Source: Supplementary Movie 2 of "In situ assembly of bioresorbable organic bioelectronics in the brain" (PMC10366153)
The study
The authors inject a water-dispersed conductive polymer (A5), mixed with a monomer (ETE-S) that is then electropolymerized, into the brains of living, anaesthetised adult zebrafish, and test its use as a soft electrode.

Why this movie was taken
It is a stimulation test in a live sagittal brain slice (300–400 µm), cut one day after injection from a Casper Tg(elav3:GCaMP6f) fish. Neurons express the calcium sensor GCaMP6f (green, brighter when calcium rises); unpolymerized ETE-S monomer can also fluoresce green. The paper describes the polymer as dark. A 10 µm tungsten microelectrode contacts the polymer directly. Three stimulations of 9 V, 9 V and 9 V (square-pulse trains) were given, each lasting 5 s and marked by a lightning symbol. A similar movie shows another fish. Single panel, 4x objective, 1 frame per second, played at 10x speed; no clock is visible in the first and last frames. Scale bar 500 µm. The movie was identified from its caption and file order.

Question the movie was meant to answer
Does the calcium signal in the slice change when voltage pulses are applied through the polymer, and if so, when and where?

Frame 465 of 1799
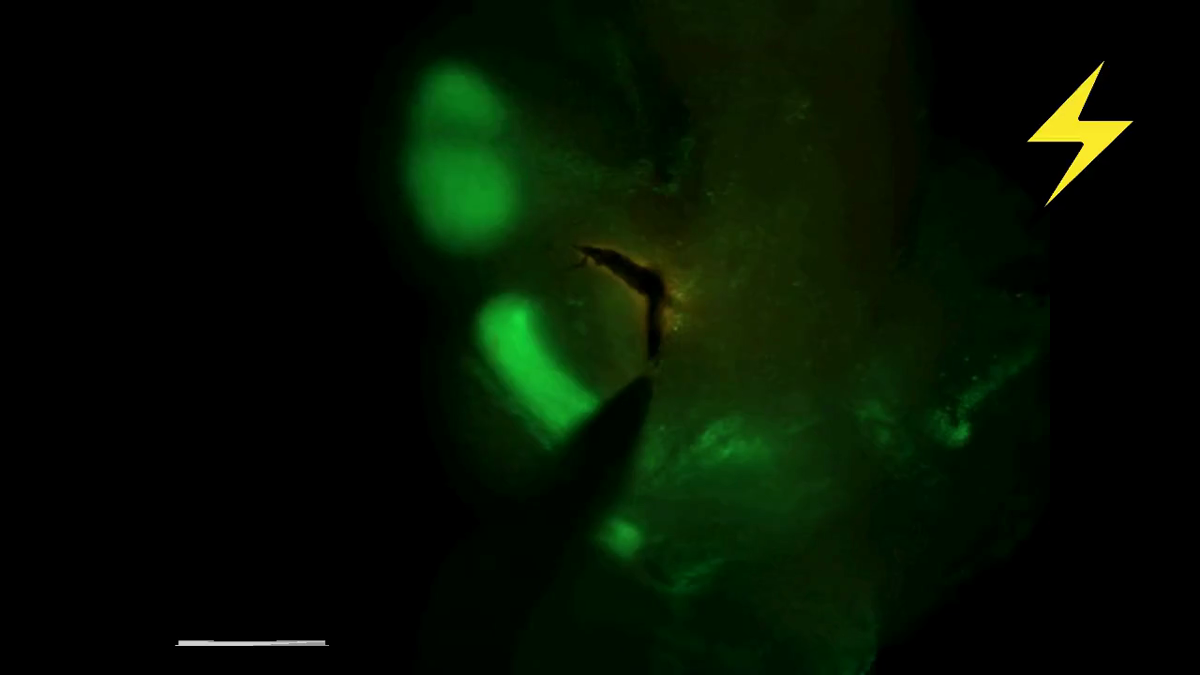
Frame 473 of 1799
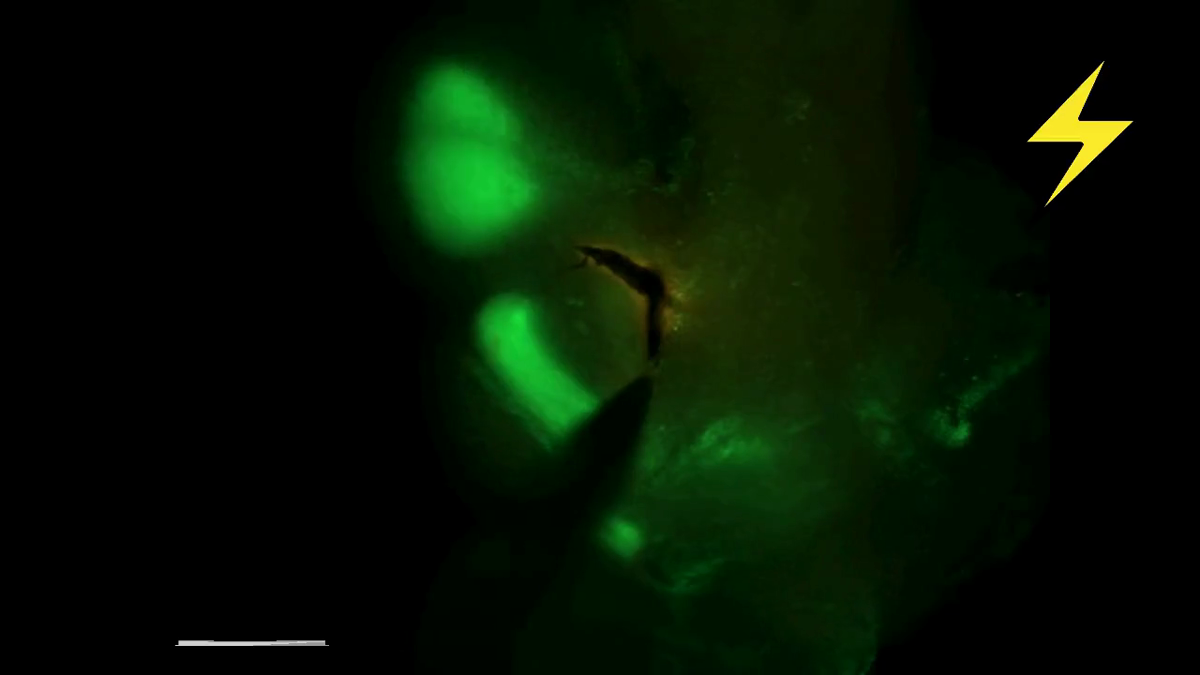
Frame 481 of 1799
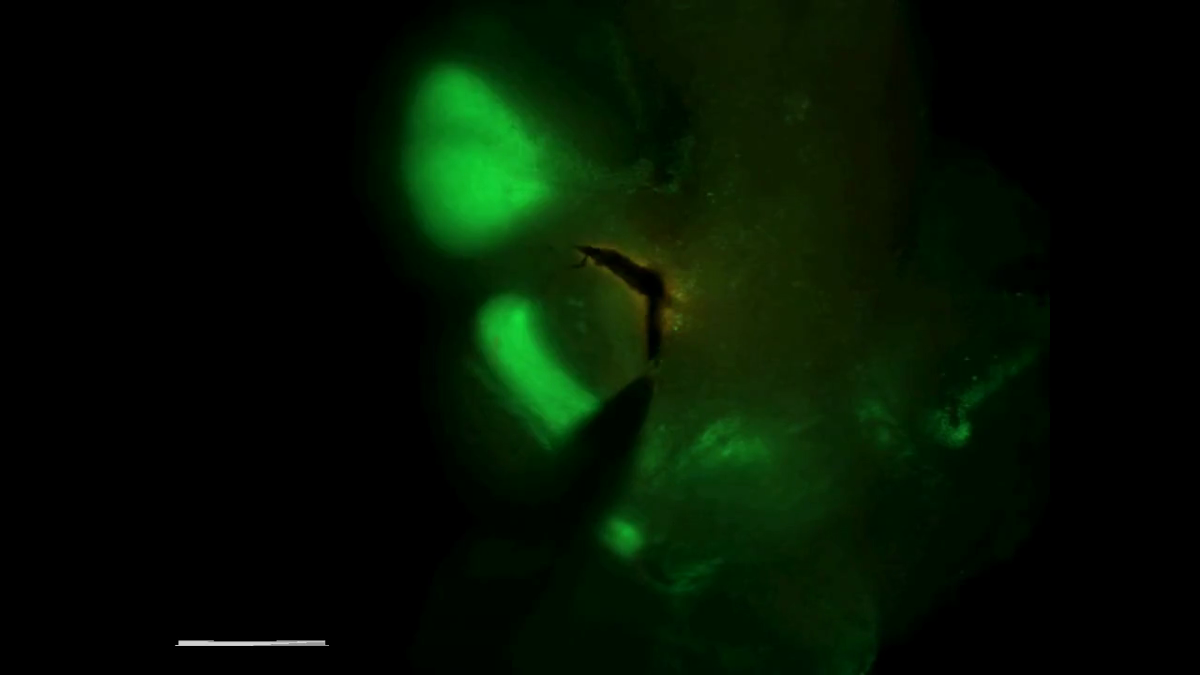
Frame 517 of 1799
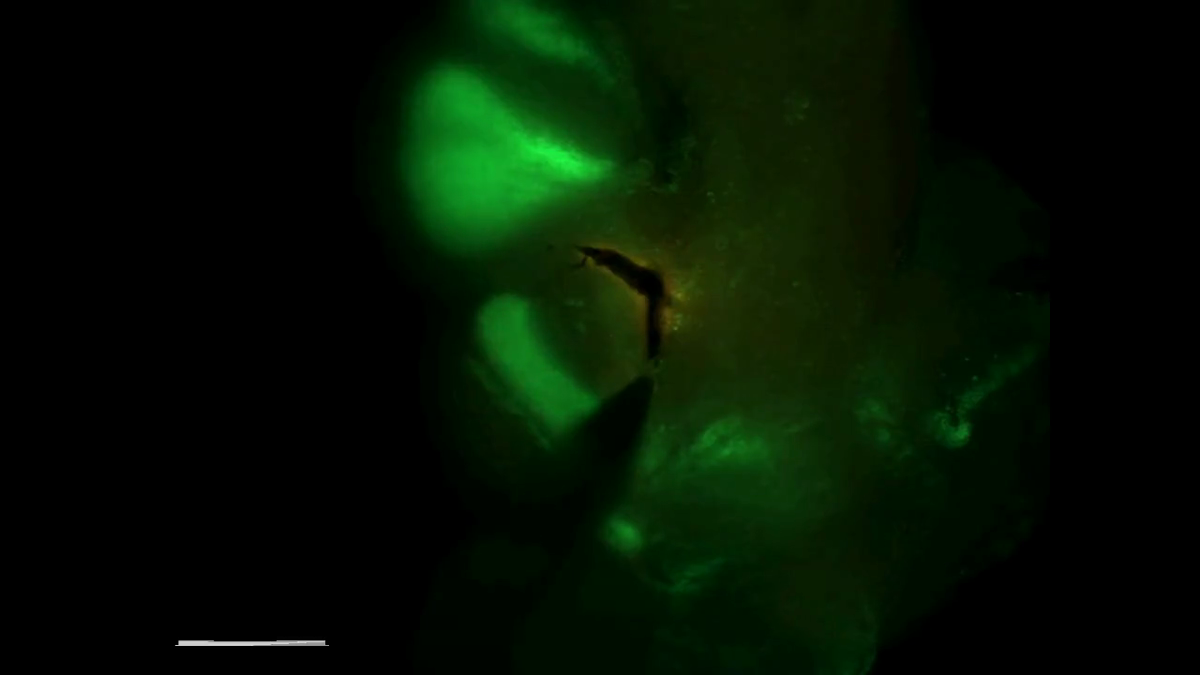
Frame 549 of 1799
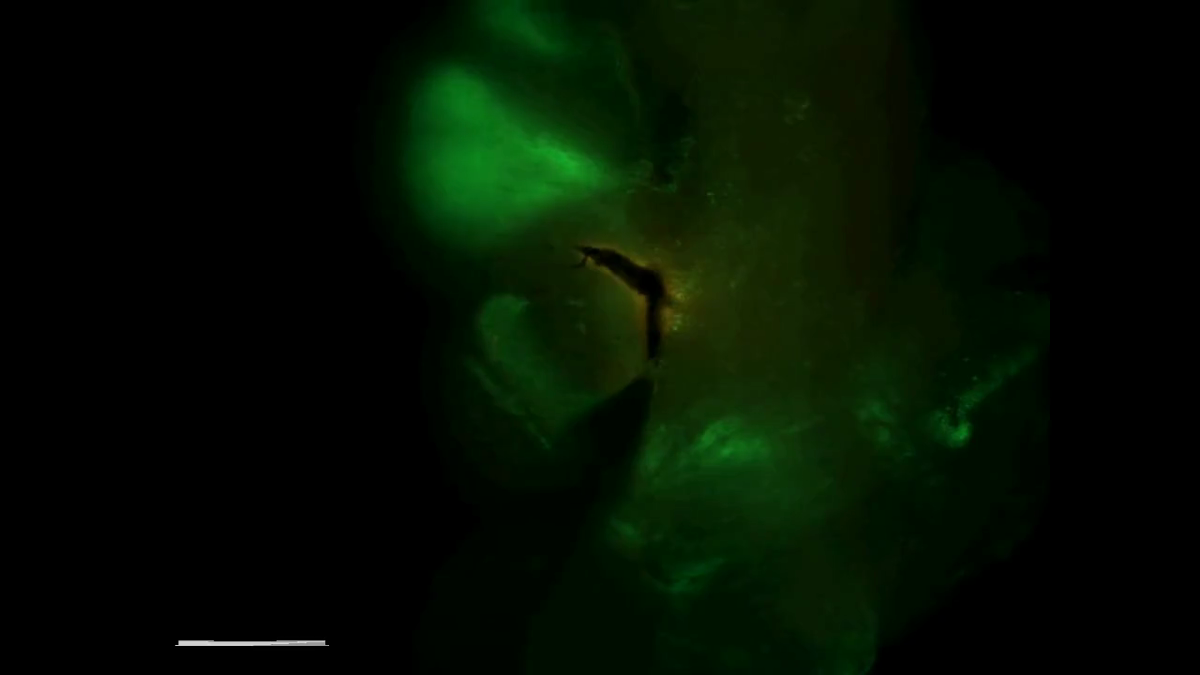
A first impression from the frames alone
A slow bright front continues down the neck after the pulses, stalls at the tip and recovers early. Seen: after the symbol disappears, signal extends from the blunt wedge (481) to the neck tip (513-517). The leading neck is brighter than the lobe body. The front does not enter the tissue beyond, and the neck has dimmed markedly by 549-564. The earlier estimate is about 40 µm/s, which assumes 5-6 file frames per second. Established: axonal conduction is much faster, and spreading depolarization travels at millimetres per minute. Inference: the speed fits a potassium- or glutamate-driven wave, while recovery within tens of seconds also fits an afterdischarge. A short, confined depolarizing wave is possible.

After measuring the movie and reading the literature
Slow calcium front outlasts pulses, then stalls
After one of three 5-second shocks to a zebrafish brain slice, a calcium signal kept creeping down the narrow end of a lobe (probably the cerebellum) at about 40 micrometres per second for about six seconds, stopped at the tip and then faded; the cause is untested.

The mechanism cannot be tested here: there is no DC potential, potassium recording, drug block or polymer-free movie. What can be tested is whether a slow front exists, and it does.

In this slice the lobe is probably the corpus cerebelli, labelled so in another fish. After the first pulse the bar-shaped torus longitudinalis responds at once and starts to fall when the symbol disappears. The lobe starts as two patches, fills, and then pushes a front into its tapering neck for about six more seconds. The kymograph gives 39 µm/s over 300 µm, r=0.99, unchanged for points reached after the pulse. Each distal site has its own steep step, which the brighter body traces do not reproduce, so glow explains only the small early foot. The edge reaches about 515 µm at 12 s, stalls and retreats. Tissue beyond brightens little.

Counts limit this. The neck front occurs in 1 of 3 pulses in this movie: the second pulse fails in the lobe and the third drives a front in the body only. Across two fish, 4 of 6 pulses give a slow lobe front and 3 of 6 clearly outlast the pulse. Speeds in the other fish are 58-112 µm/s, with one direction too quick to resolve.

Recovery is less clean than it first looked. In pulse 1, half-fall comes near 18 s along the neck and in a separate band, although onset is staggered by 2.5 s per 100 µm. But falls to 90% and 25% are graded, another body path half-falls at 16 s, and the other three front events have graded switch-off. The shared ending is therefore one event at one level.

Two readings stay close. A slowly recruited afterdischarge fits the non-travelling half-fall, because ictal discharges can end almost together, but ictal fronts there are about 13 times faster. An abortive spreading depolarization fits the speed, about 2.3 mm/min, and the graded endings elsewhere, but not the first event's ending. I put them at 40% and 38%. Sequential recruitment without a true wave is third.

The paper reports a 'signaling cascade' of up to 20 s, rundown on repetition and silent gaps, and Fig. 5 shows the lobe filling after a pulse. I found no front speed, stall or wave reading there. This is a new measured instance of a known kind of slow excitation, of moderate interest mainly as a caution: late lobe activity need not mark tissue driven directly by the polymer.

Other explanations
1. Abortive or partial spreading depolarization, about 38%. For: 2.3 mm/min equals cortical values in mouse slices, 2.13-2.35 mm/min (PMC12136302); potassium-diffusion models give 0.03-0.035 mm/s; stops at a boundary; later pulses weaker; the graded switch-off in 3 of 4 events (1.1-2.5 s per 100 µm) is what a travelling recovery would give. Against: in pulse 1 itself the half-fall does not travel; return is fast (about 10 s at half height in the distal neck); S1 speeds are 58-112 µm/s and one direction is unresolved. No DC or potassium data.
2. Sequential recruitment by synaptic or diffusing drive with local thresholds, not a self-propagating wave, about 17%. For: speed varies with direction and trial; the separate band lights almost together (r=0.58). Against: linear front, r=0.99, amplitude kept.
3. Glial wave driving or accompanying neurons, about 3%. Reporter is neuronal (elav3).
4. Scattered light, monomer movement, focus or processing artefact, about 2%. Glow explains the early foot and the tissue past the tip. Against: distal steps not reproduced by body traces; return to near baseline; lobe fronts in a second fish. The lobe outline drifts about 20 px over the film without a step at the event.

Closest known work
Nearest: PMC8797236 (opened, passages): rat slice ictal fronts with delayed onset and near-simultaneous end, about 0.5 mm/s. Same: slow recruitment. Differs: tenfold faster, 4-AP, electrical recording. PMC12136302 (opened, passages): cortical spreading depolarization in mouse slices, 2.1-2.35 mm/min. Same speed; differs: cortex, KCl, DC evidence.
PMC10366153 (source, opened): same movies, 'signaling cascade'; no front measured.
PMC7147746 (opened, passages): model, potassium diffusion 0.03-0.035 mm/s. 
PMC10676372 (opened, passages): partial spreading depolarizations that stop within rat cortex.
PMC5583756 (opened): calcium wave from hindbrain to forebrain after cardiac arrest in larval HuC:GCaMP5 zebrafish; same reporter family, different trigger, age and scale.
PMC6424556 (opened, passages): PTZ seizures in larval zebrafish, rapid brain-wide spread.
PMC5784157 (opened, passages): slow hippocampal source, about 0.01 m/s, much faster.
Seen in search only: PMC6707163, PMC8706707, PMC5993812.
Left as new: the measured slow, stalling, stimulus-triggered front in an adult zebrafish slice lobe, in one event. My searches found none.

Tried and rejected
Scaled-glow model of the neck (fails distally). Simple half-maximum map (contaminated by glow beyond the tip). Saturation (none). Red channel as an optical sign of depolarization: follows green, uninformative. Swelling step: slow drift only. Front fit in the separate band: nearly simultaneous, r=0.58; its baseline is also clipped near a constant 13 by display or compression, so its early rise is uncertain. One universal speed: rejected (39 to 112 µm/s, one direction unresolved at 1 Hz). Shared switch-off as a general feature: rejected, 1 of 4 front events, and only at the half-fall level. 'S1 2 of 3 pulses clearly outlast the pulse', in my first draft: corrected to 1 clear, 1 marginal.

